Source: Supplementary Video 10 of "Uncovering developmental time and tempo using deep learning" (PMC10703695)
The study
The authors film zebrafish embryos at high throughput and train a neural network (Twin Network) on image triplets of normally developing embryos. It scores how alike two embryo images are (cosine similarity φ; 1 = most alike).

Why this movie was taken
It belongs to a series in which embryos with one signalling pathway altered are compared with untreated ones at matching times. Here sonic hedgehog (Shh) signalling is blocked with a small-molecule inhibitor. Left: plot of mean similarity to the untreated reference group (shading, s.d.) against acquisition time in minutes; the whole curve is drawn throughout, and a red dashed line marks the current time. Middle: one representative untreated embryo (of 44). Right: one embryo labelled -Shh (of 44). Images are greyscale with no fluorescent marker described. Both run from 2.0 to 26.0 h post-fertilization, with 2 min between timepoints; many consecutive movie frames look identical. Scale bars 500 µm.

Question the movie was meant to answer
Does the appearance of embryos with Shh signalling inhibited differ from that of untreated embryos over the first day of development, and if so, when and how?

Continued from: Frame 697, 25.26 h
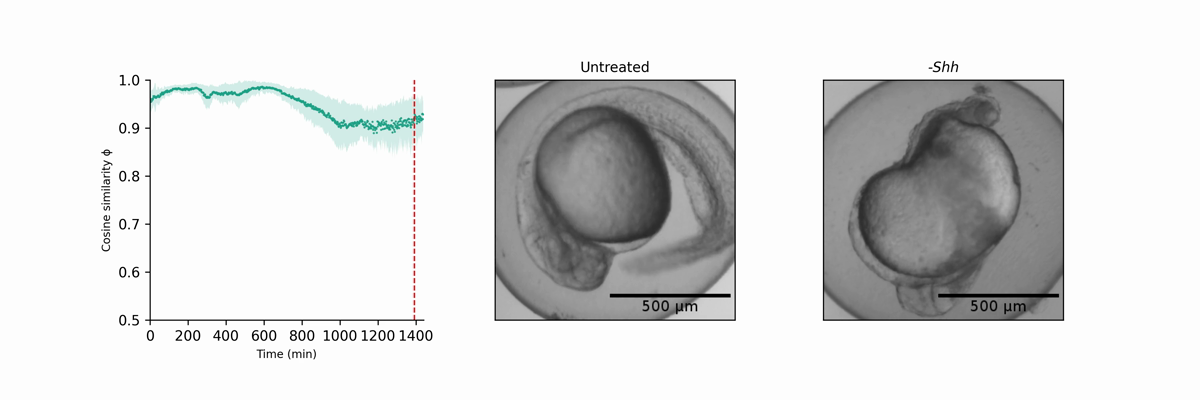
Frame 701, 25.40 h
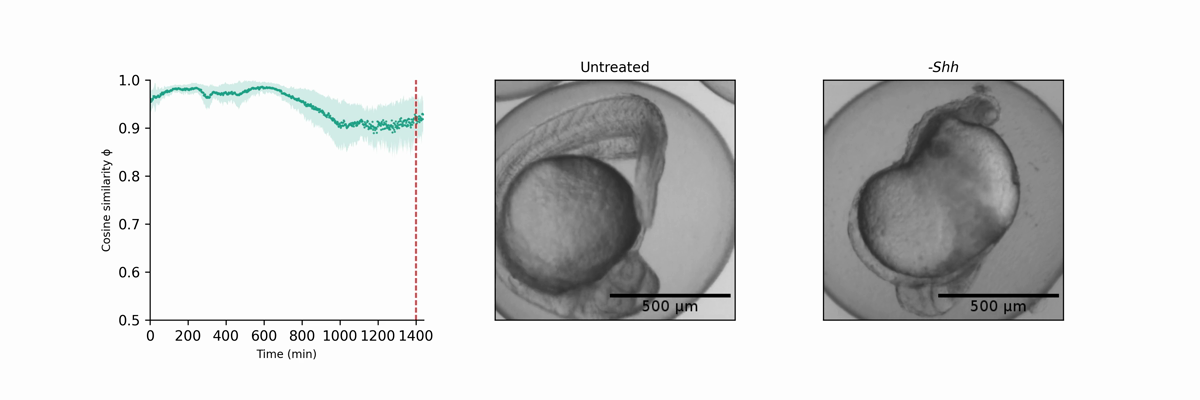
The untreated embryo bends its posterior body first and then shifts as a whole. By 25.33 h its head and anterior trunk have barely moved, but the tail, which had arced toward the head, is curled end-on beside the yolk. By 25.40 h the trunk and yolk have moved too, and the tail folds back sharply toward the head. Moving the tail while the head stays nearly in place is hard to explain by passive rolling. It fits contraction of posterior trunk and tail muscle, with the chorion probably helping to keep the resulting fold.

The new view shows regular chevron somites along the trunk. In other studies this shape depends partly on Shh-induced slow muscle, the same fibres needed for normal early coiling.

The -Shh embryo keeps its posture, and no chevrons can be read in its short, ragged axis. Mean similarity stays near 0.92, so the group difference persists.

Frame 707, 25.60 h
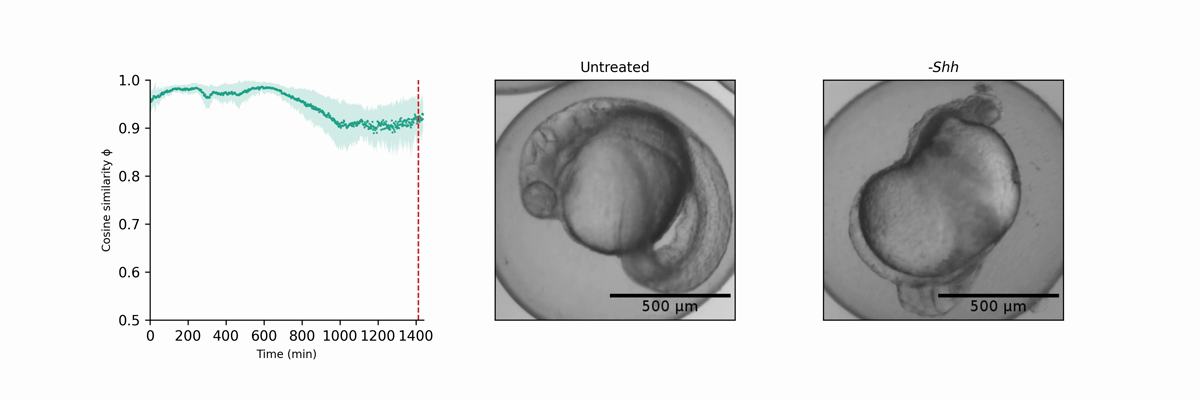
The untreated embryo keeps driving itself around inside the chorion, this time with successive turns adding up. By 25.47 h its sharp posterior fold has opened, leaving a nearly straight tail pointing at the head. By 25.53 h head and tail have swung round together with little change in their curve, and by 25.60 h the head has moved on in apparently the same direction while the posterior body curls up beside the yolk. Bending and whole-body turning therefore partly separate: trunk muscle contractions probably push the body against the chorion, and the embryo then slides round in the perivitelline fluid. Images minutes apart cannot show the path between poses.

The last view separates the eye, with its lens, from the folded brain walls and the small ear vesicle farther back.

The -Shh embryo shows no posture change or outgrowth, still compatible with lost motor output or general damage. Mean similarity stays near 0.92, so the group difference persists.

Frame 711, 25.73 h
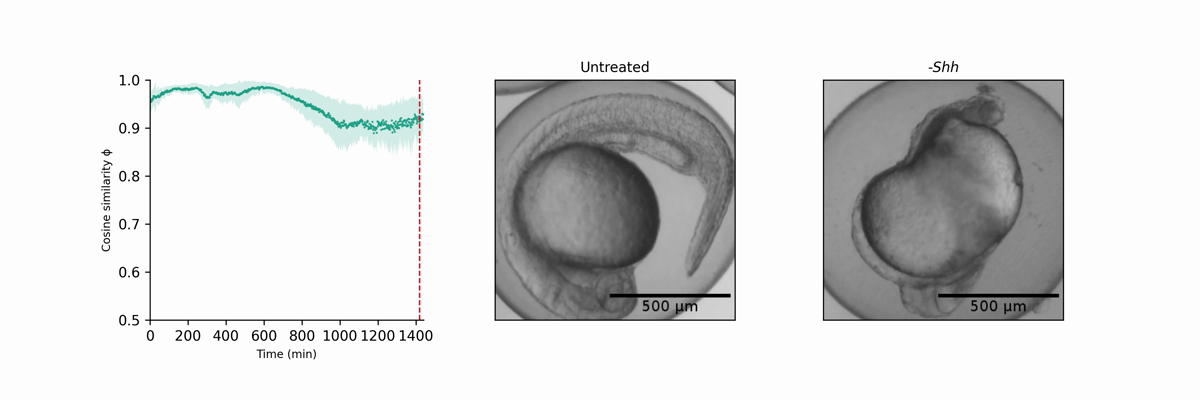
The untreated embryo uncoils its posterior body while its head continues round the chorion, so bending and turning again partly separate. By 25.63 h the curled-up posterior body has become a sharp fold, with the tail pointing at the head; by 25.73 h that fold has opened into a gentler bend and the head has moved further round. This reversal again fits trunk and tail muscle contracting and relaxing.

The open pose gives the clearest view of posterior anatomy so far. The yolk extension ends bluntly beneath the trunk, probably near the future cloaca, and beyond it a free, tapering tail runs for roughly 400 µm, the product of the outgrowth that began as a low tailbud. In both later poses the body bends near this junction, perhaps because the trunk in front is stiffened by the yolk extension.

The -Shh embryo still shows no posture change and no comparable tail or yolk extension. Mean similarity stays near 0.92.

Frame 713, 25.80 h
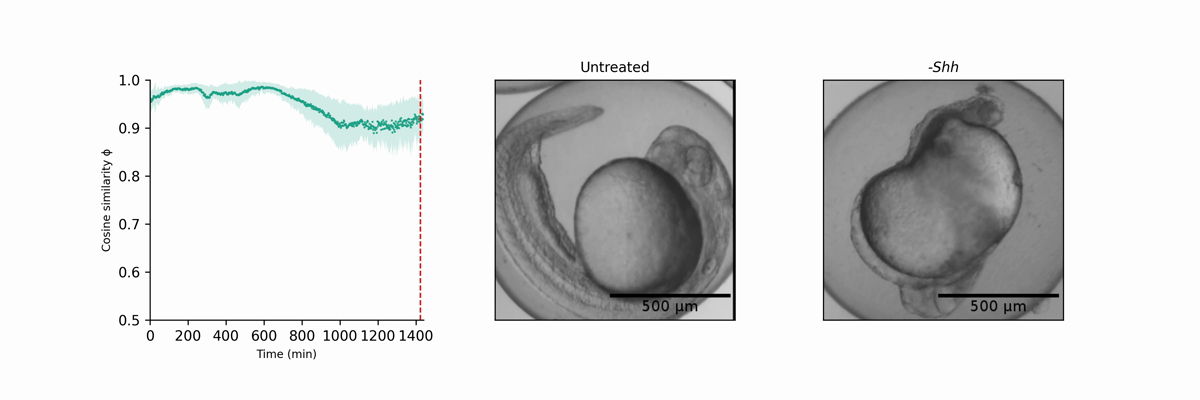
The untreated embryo turns round inside the chorion largely as one unit, reaching its new pose within four minutes, by 25.80 h. The head travels well over a quarter of the way round, while the body keeps curving the same way, so the embryo probably still presents roughly the same flank rather than having flipped over. The tail again bends where the yolk extension ends, now more sharply and toward the head, which supports this junction as a favoured hinge. A brief trunk contraction pushing against the chorion probably supplies the force, although sliding between poses remains unseen.

The head now shows the eye with its lens, and behind it the small ear vesicle with dark, probably otolith, specks.

The -Shh embryo shows no new movement or outgrowth. Mean similarity stays near 0.92, so the group difference persists.

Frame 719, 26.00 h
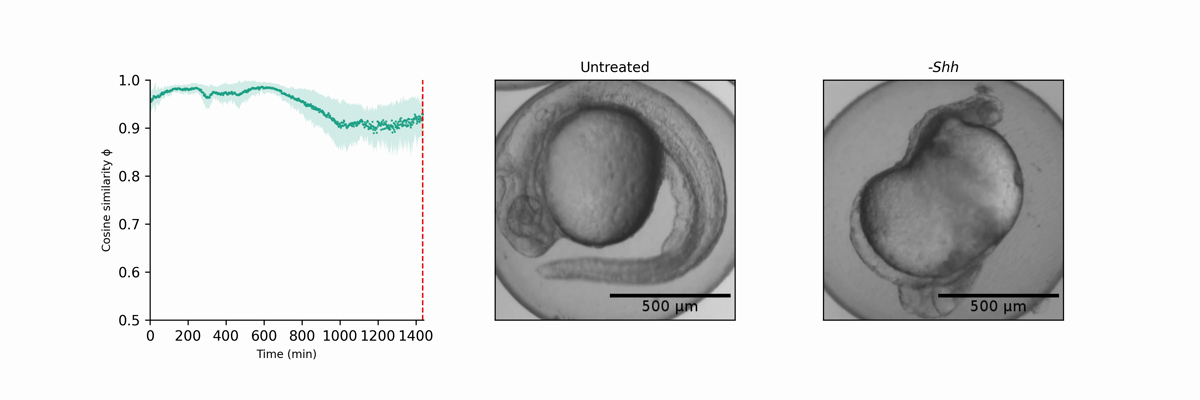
The untreated embryo is still turning itself as the movie ends, and again returns to an earlier pose. By 25.87 h its head and tail have swung to opposite sides with the body curving the same way, as in the last turn. By 25.90 h they have swung back and the head has rolled obliquely, with one eye at its edge. By 26.00 h the 25.87 h pose has nearly returned, supporting a few stable poses between trunk muscle contractions in the tight chorion. The body again bends most near the end of the yolk extension, ahead of a long, free tail.

The -Shh embryo ends still, with a short, ragged axis, an indented yolk and no readable chevrons.

Mean similarity ends near 0.92. The groups therefore look alike through gastrulation, diverge during segmentation and stay apart. That timing fits a need for Shh in midline and muscle patterning, but the score cannot separate this from delay, general damage or missing movement.

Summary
The zebrafish embryo turns one cell into a segmented, moving body through overlapping programmes. Both embryos cleaved at 2 h, began epiboly by about 4–5 h and spread the blastoderm over the yolk by 8 h, with no visible need for Shh. The untreated embryo raised head and tail rudiments by 11 h, formed a somite row by 13–14 h, freed its tail by 17 h and drew out a yolk extension with chevron somites by 18.5–20 h. From about 20.2 h it repositioned itself in bursts to 26 h, probably by trunk muscle contraction.

In other studies, midline Shh acts through Smoothened and Gli to specify slow muscle, most motor neurons and ventral neural tissue. The -Shh embryo showed no readable somite row, raised a presumed head and tail from about 17.6 h, divided its yolk into two lobes by 21 h and stayed in one posture, with a short, ragged axis. Mean similarity fell from about 0.985 to 0.91, mostly between 13.5 and 18.5 h.

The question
Partly answered. Embryos with Shh signalling blocked do come to look different: mean similarity stays near 0.96–0.98 through gastrulation, declines from about 13–13.5 h, levels off near 0.91 by 18.5 h and ends near 0.92. The 17.04 h frame shows the divergence under way; the 24.46 h and 26.00 h frames contrast a long, curved body with a short, ragged one. The group effect is modest: in the companion movies from the same study, late similarity is about 0.88 for PCP-inhibited and 0.75 for BMP-inhibited embryos.

How they differ is less clear. Orientation hides the treated embryo's somites, so loss of chevrons cannot be confirmed. Delay, general damage and missing movement could all lower the score, and the curve alone, without an untreated-to-untreated baseline, does not isolate Shh-dependent anatomy.

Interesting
First, the -Shh embryo's stunted axis and two-lobed yolk exceed the usual effect of Hedgehog loss, which other work describes as cyclopia, a ventrally curved tail and rounded somites (PMC12958812). Its beaded outer tissue also draws back from one flank between 21 and 22.2 h, and a clear space opens beside the head by 22.5 h. These could mean drug toxicity, poor health or a second target. I am confident of the shape, not its cause. Compare shh or smoothened mutants and lower doses, stain for cell death, and test rescue by downstream pathway activation.

Second, the -Shh embryo keeps one posture while its partner repeatedly turns. Missing motor neurons and slow muscle could explain this, but so could wedging or ill health. Images minutes apart would also miss brief twitches that return to the same pose. I am moderately confident that movement differs in this pair and unsure of the cause. Film dechorionated siblings at high speed, check heartbeat, label both cell types and stimulate muscle directly.

Third, the untreated embryo revisits similar poses (24.46 h and 26.00 h) and often bends near the end of its yolk extension. Chorion confinement and a stiffer trunk may create a few stable poses. This rests on one embryo, so confidence is low to moderate. Compare pose statistics across the 44 untreated embryos, with and without chorions.

